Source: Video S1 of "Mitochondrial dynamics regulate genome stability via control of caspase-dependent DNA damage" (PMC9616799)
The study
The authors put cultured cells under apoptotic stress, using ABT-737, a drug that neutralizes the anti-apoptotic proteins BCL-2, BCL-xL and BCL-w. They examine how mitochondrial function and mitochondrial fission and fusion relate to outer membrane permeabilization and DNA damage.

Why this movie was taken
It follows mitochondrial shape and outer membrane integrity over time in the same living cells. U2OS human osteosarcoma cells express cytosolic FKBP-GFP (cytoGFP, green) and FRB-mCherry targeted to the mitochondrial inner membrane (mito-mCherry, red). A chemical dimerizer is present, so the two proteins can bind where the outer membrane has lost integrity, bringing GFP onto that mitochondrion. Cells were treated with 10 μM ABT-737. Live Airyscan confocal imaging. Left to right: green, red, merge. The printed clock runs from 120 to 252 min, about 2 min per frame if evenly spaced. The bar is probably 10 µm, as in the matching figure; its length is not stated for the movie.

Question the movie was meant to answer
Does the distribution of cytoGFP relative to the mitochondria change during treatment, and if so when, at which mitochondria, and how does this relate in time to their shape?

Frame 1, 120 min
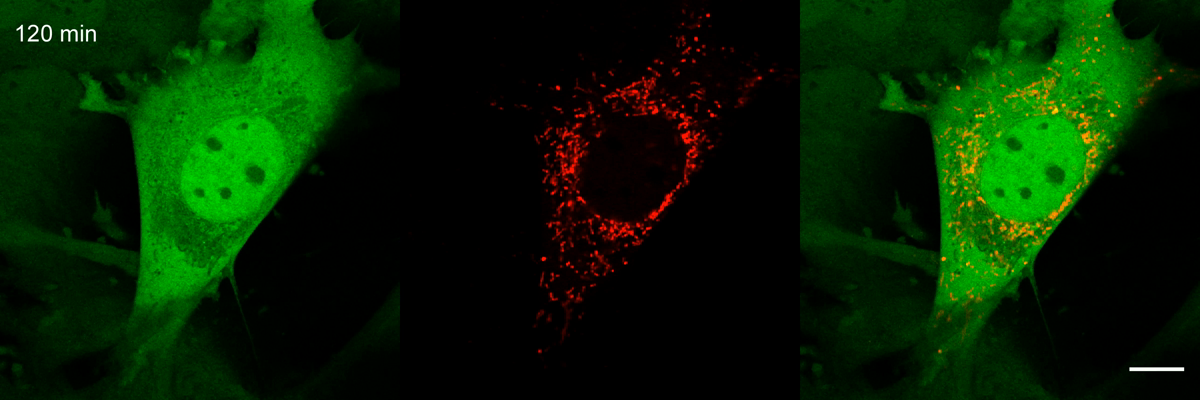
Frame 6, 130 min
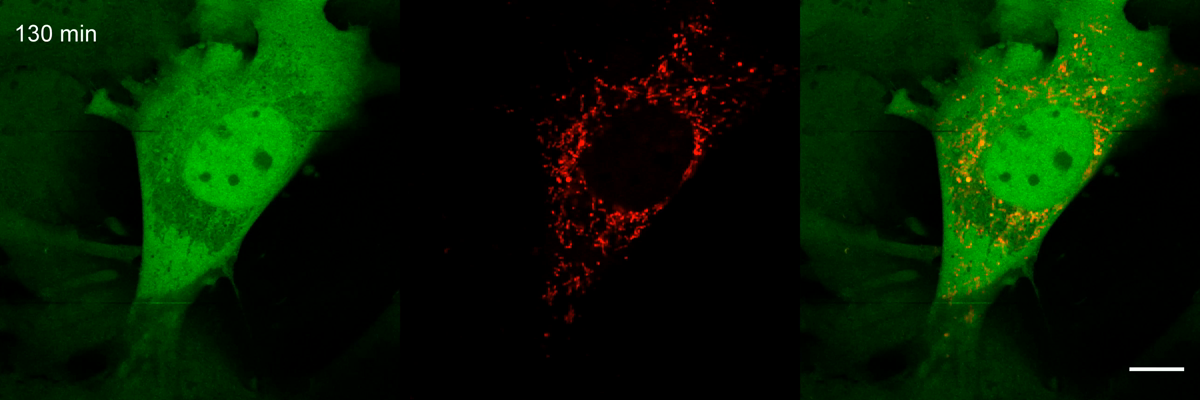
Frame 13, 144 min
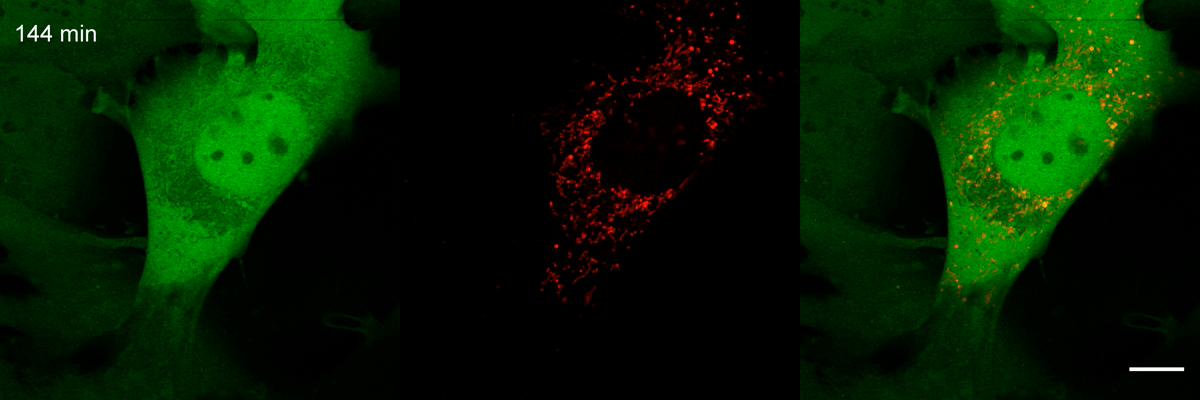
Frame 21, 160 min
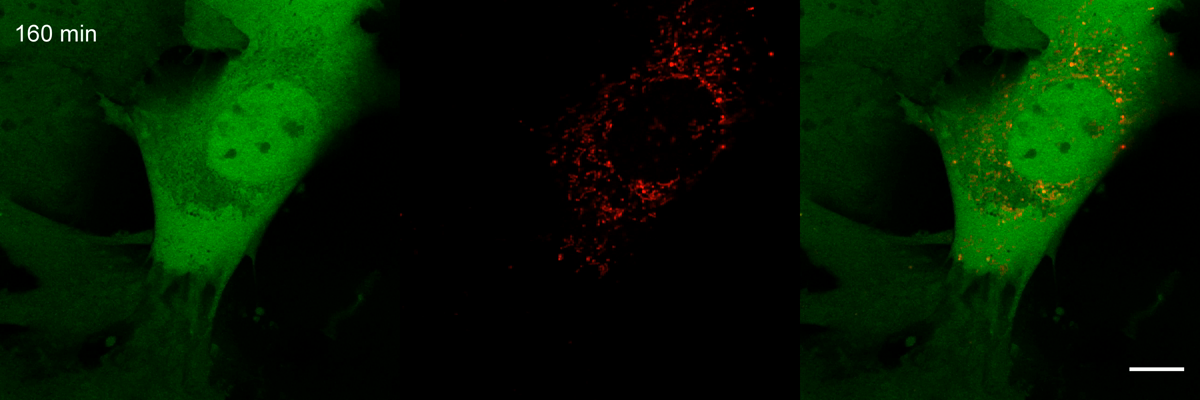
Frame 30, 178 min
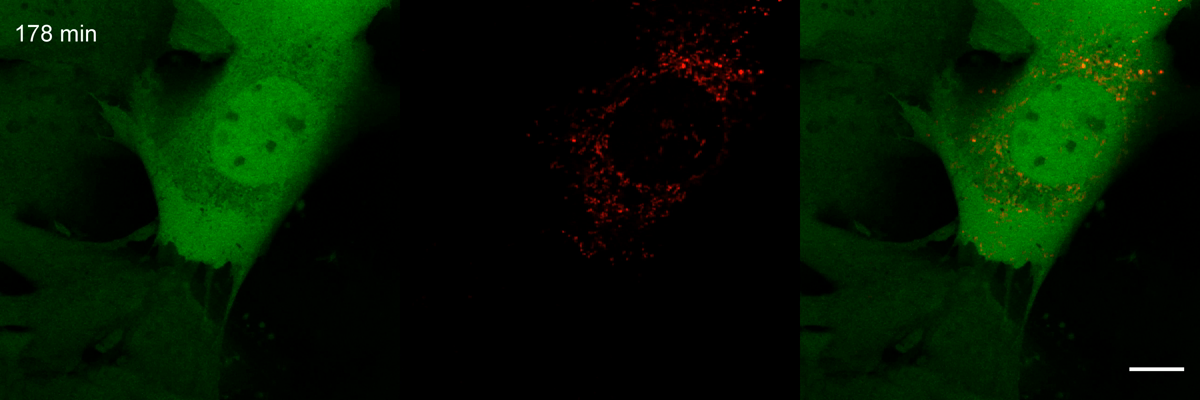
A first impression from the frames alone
A few mitochondria gain cytoGFP and then lose the excess while bright mito-mCherry bodies remain nearby. A rounded body on mito-mCherry becomes GFP-rich at 124 min and loses the excess by about 138 min. A second, compact body is GFP-rich from 136 to 148 min. Bright mCherry bodies without a GFP excess are still seen in the same area from 142 to 156 min, although identity across frames is not certain. Dimerizer binding is normally very stable, so loss of GFP needs explaining. Options are fusion with intact mitochondria that dilutes the GFP, delivery to an acidic lysosome where GFP is quenched and mCherry persists, or movement out of focus. Any of the first two would mean the cell repairs or clears locally breached mitochondria, which bears on how it survives ABT-737.

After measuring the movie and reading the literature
One mitochondrion's green leak marker fades before red
In one cell on the cell-death drug ABT-737, the round mitochondrion that the paper shows as having taken up cytosolic GFP loses most of that GFP over about 15 minutes while its red label dims less, but this was seen in one of only four green-marked mitochondria that could be followed, and the cause is untested.

The tests that would settle the cause cannot be run here: there is no z-stack, lysosome marker, bafilomycin arm, fusion or autophagy mutant, or no-dimerizer movie. What follows is one body in one cell.

The reporter marks a breach of the mitochondrial outer membrane by letting cytosolic GFP reach mCherry on the inner membrane. The paper shows this with one frame pair, 120 and 124 min. The finding asks what happens next.

Tracking gave four green-positive mitochondria among 73 tracks. All four gained and lost the green excess, so the reader was right that the mark is transient in the image. In three of the four, red faded with green, and focus or loss of compaction is enough to explain them. The reader's second body is one of these three.

The fourth, the large round body arrowed by the authors, behaves differently. Its green excess falls from 0.50 at 124 min to 0.13 at 138 min and near zero from 140 min. Against the first four frames, green is 0.55 +/- 0.14 at 132-134 min and 0.33 +/- 0.12 at 136-138 min, while red corrected for display clipping is about 1.1-1.2 and then 0.9-1.2. Later green is 0.13 and red 0.6-0.7, with less certain identity. Some measures weaken this: from 124 to 134 min alone the fitted green integral is unchanged and the green/red ratio barely falls. The separation rests mainly on 136 min onwards. I put true selective loss at about 70%.

The onset is also insecure. In all four bodies green appears with or after a rise in red, and at 122 min nothing of this body's size and brightness lies where it appears at 124 min. Entry into the plane already labelled, or rounding as it was breached, would look the same. The frame pair in Fig 3D therefore does not by itself show GFP arriving on this body.

Why GFP falls is inference. Acid delivery fits, because acid dims GFP before mCherry and mitochondria permeabilised by ABT-737 recruit autophagy adaptors; I give it 30%. Release from the dimerizer, bleaching of a trapped pool and some depth change remain. Fusion is least likely, since the body stays compact and alone.

The passages I read do not report the loss. The Discussion says mitophagy may affect steady-state detection, and the 2015 reporter paper suggests removal could limit damage. What is new is one time course consistent with that suggestion. It is a reason to repeat the movie with z-stacks, unclipped red and a lysosome marker, not yet a reason to correct counts made at 3 h.

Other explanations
1. Axial movement or loss of compaction, changing both channels. For: green and red rise together in 4 of 4 and fade together in 3 of 4. Leading explanation for B, C and the right-hand body. Against, for A: green falls about threefold by f9-f10 while corrected red hardly falls. About 25% as main cause for A.
2. Release of GFP: rapalog-link exchange, cleavage, or a change in dimerizer balance. It would spare red. Methods give 50 nM heterodimerizer; nothing opened confirms the first reader's premise that binding is very stable. About 20% for A. Untested.
3. Fusion with intact mitochondria diluting GFP. A stays compact and isolated, with no GFP spreading along a tubule. About 5%. No MFN test.
4. Photobleaching of a trapped GFP pool. Local cytosolic green falls about 16%, but cytosol can refill. About 15%.
5. Mis-linking after f10. Possible at f11-f14; the fall from 0.50 to 0.13 is complete by f10. About 5% for the main decline.

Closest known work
Nearest opened: PMC10923902 Saunders 2024 (passages): ABT-737 plus caspase inhibitor in MEFs; herniated mitochondria recruit LC3 and adaptors and reach lysosomes. Same proposed fate; differs in cells, reporter and widespread permeabilisation. Left as new: one time course of a cytoGFP mark fading on one mitochondrion under sublethal stress, cause unknown.
PMC4352766 Ichim 2015 (passages): introduced the reporter; suggests removal of permeabilised mitochondria may limit DNA damage; no tracked loss in passages read.
PMC9616799 source (passages and figures): gain reported, loss not.
PMC9018395 (passages): mitophagy and dynamics genes limit heterogeneous MOMP; a screen.
PMC12717247 (passages) and PMC10584674 (passages): minority MOMP, no such time course in passages read.
PMC6961211 (abstract only): GFP quenched, mCherry retained.
Lindqvist 2018: not opened.

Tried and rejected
Bleed-through: most equally bright red bodies carry no green excess. Whole-field focus: nucleolar contrast and red sharpness flat over f1-f14; does not test one body's depth. Body B as a second case of separate loss: rejected. Two further green-positive bodies, found by tracking: rejected as separate loss, both colours fade together. The first version compared green amplitude with red integral over f3-f8; that was not like for like and is replaced by a check. Fit reliability was tested by simulation. Other movies as controls: wrong reporter.

